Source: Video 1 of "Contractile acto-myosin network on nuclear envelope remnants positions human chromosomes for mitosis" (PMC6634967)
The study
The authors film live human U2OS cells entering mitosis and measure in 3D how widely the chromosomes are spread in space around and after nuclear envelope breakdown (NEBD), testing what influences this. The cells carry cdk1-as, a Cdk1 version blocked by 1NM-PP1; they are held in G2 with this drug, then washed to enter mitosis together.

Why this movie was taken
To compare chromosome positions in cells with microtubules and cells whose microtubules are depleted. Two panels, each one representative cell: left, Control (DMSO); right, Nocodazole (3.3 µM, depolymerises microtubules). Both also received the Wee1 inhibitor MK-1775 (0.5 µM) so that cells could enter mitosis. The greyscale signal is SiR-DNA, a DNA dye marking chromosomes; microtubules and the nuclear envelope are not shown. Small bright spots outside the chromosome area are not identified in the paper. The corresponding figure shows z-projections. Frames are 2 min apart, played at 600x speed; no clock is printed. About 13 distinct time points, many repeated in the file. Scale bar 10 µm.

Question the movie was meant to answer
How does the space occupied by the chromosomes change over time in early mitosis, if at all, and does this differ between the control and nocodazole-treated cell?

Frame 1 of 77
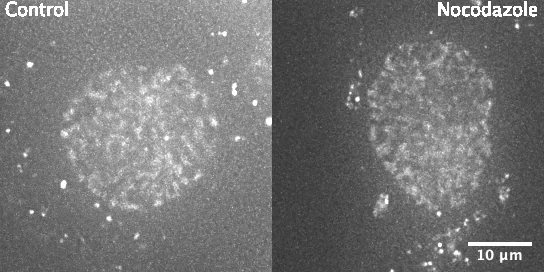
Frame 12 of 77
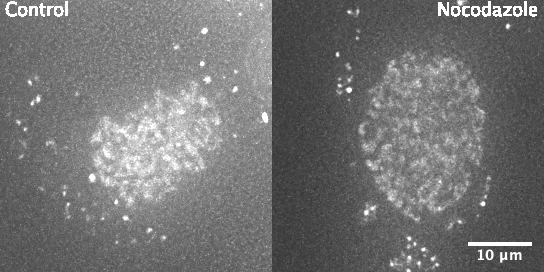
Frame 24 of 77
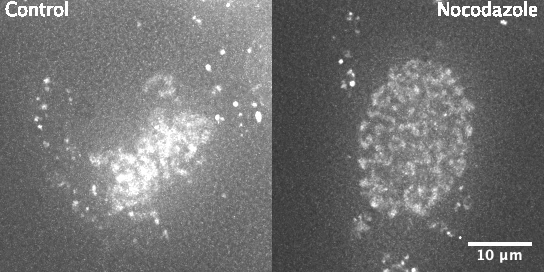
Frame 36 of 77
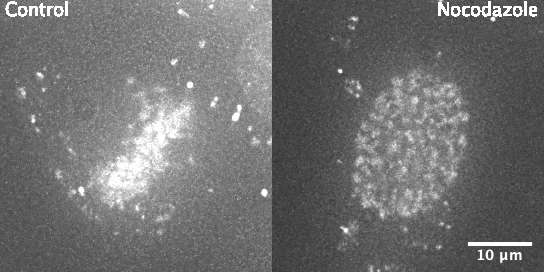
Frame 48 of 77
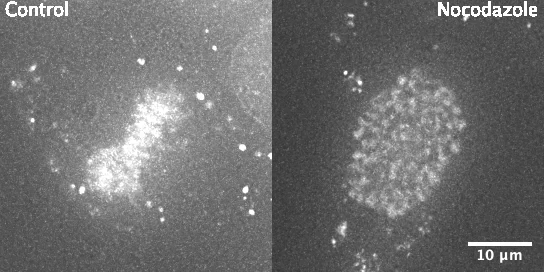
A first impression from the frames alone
Microtubule-depleted chromatin appears to contract in two phases: a long slow one with a smooth edge, then a fast one with a knobbly edge. The territory loses only about 6-11% of its projected area per 4 min up to frame 48, with a smooth outline and well-spaced clumps. It then loses about 19% and 28% in the next two steps as the margin roughens. The change of rate coincides with the change in edge texture, which suggests two mechanisms: prophase condensation or nuclear volume loss first, then a contraction around or after NEBD, possibly actomyosin. The slow phase removes roughly a quarter of the area. That is close to the one-fifth loss noted in the summary for the single pnBB-treated cell of the same study, so the slow part may be the myosin-independent part. This is a guess from single cells.

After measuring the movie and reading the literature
Late fast shrinkage seen in one cell only
In 1 of 2 filmed cells without microtubules, the chromosome patch seen from above shrinks slowly for about 16 minutes and then faster; but the whole clip lies after nuclear envelope breakdown, the second cell does not end fast, and coarse side views suggest that the patch thickens as it narrows, so two mechanisms are not shown.

After nuclear envelope breakdown (NEBD), U2OS cells draw their chromosomes together even without microtubules. The first reader saw this in two phases in one nocodazole cell, slow with a smooth edge then fast with a knobbly one, and proposed prophase condensation followed by contraction around NEBD.

What could not be tested comes first: the z-stack, reporter channel, cell height and per-cell volume tables were unavailable, so the cause of the late speed-up is open.

Seen: in that one cell projected area falls from 421 to 186 um2, losing 3.8, 11.1, 7.2, 7.5, 18.4 and 26.2% per 4 min, with a break near 17 min. The edge roughens from about 0.3 to 0.42 um in the last points, but its own break is weak.

The timing half of the interpretation is wrong. Figure 1C shows the same images labelled from 0 min (NEBD) to +24 min. No part of the movie is prophase. The paper argues against condensation from mass volume, though this was measured in cells with microtubules.

Does it repeat? In 0 of 1 comparable cells. The nocodazole cell in Video 6 loses 8.3, 11.7, 13.2, 18.5, 9.9 and 3.9% per 4 min. It speeds up to 16 min, which partly favours the reader, but then slows when the first cell is fastest. Mean volumes of two sets of ten nocodazole cells also flatten late. Against my reading, 1 of 10 published volume traces pauses and drops again at 14-18 min; I cannot exclude that it is this cell.

Is the late phase three-dimensional? Supplement 4 to Figure 1 shows this cell from the side. The chromosome set appears about one z-slice thicker at +20 and +24 min. Area times height gives 1, .93, .75, .66, .60, .70, .49: no speed-up at 16-20 min, but a fall at 20-24. If height were constant the break would stay. A disc-to-rounder shape change is therefore my best explanation at about even odds; a true late contraction remains possible at about one in four. Rounding as a cause is inference.

The myosin idea has a small core. Nocodazole means with and without the inhibitor are close for 4-6 min (10 and 9 cells), and the inhibited Video 6 cell loses most of its area early. But by +16 min the means have separated widely, inside this cell's slow phase.

The nearest paper opened, PMC13258745, puts network lifetime at 10-15 min and finds slight re-expansion in nocodazole after 15 min. What remains new is one cell's late change of shape, visible in the supplement but undiscussed.

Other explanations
1. Prophase condensation or nuclear volume loss first, then NEBD contraction (the reader's): about 2%. Against: frame 1 is labelled NEBD; mean CSV does not fall before NEBD. Limit: chromosome mass volume was measured in 3 cells with microtubules (and with pnBB), not in nocodazole, so some post-NEBD condensation in nocodazole is not directly excluded.
2. Slow part = myosin-independent part: about 12%. For: the nocodazole and nocodazole+pnBB means (10 and 9 cells) are close for about 4-6 min, and pnBB cells lose about a fifth; the Video 6 pnBB cell loses area mostly in the first 8 min (9.7, 4.7, 1.8, -0.7, 3.4, 3.6% per 4 min; total about 21%). Against: by +16 min the means are about 0.84 vs 0.57, so much of the myosin-sensitive loss falls inside this cell's slow phase. Whether pnBB removes only a fast phase was not fitted per cell.
3. True late second contraction in this cell (delayed network contraction, cortex-driven rounding, or clustering after envelope remnants go): about 25%. For: the constant-height result, the 20-24 min fall in the proxy, 1 of 10 volume traces with a late drop, and a faster middle step in the Video 6 cell. Against: Video 6 ends slow; both means flatten; the follow-up paper says the network persists 10-15 min and that mean CSV in nocodazole slightly rises after 15 min.
4. Tilt or focus: about 8%; the side-view hulls show no steep tilt. Not tested on raw z data.
Remainder: other or mixed.

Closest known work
PMC6634967 (source, opened): 3-D CSV after NEBD in nocodazole with and without pnBB. Same cell and process; it measures volume, and its means slow down with time.
PMC13258745 (opened, passages): nearest other paper. CSV falls after NEBD in nocodazole with and without azidoblebbistatin; network lasts 10-15 min; nocodazole mean slightly increases after 15 min, attributed to re-scattering; rounding start timed and unaffected by azBB. Nothing in the passages read describes a late speed-up of projected area.
What is left as new: only the shape and timing of one cell's late in-plane shrinkage, cause untested.
PMC7262599 and PMC8786303: seen in search only, not opened; leads, not tests.

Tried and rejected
First mask took in granules at frame 3. Texture mask took in granules in the Video 1 cell and at the end of the Video 6 cell. The first intensity mask of Video 6 leaked into a neighbour before 12 min; my first report used only its 12-24 min part (15.6, 11.6, 10.0%) and called that cell decelerating throughout. The corrected mask (contours follow the chromosomes, slightly generous near the neighbour at 0-4 min and the bright ring) shows it speeds up to 16 min and then slows, so that statement is withdrawn. The pnBB cell's early loss also depends on mask: by 6 min 16%, 8%, 12%. Hull images could not be digitised (no files in sandbox); heights were read by eye. Volume traces could not be matched to this cell. Search on rounding and chromosome height found no precedent.

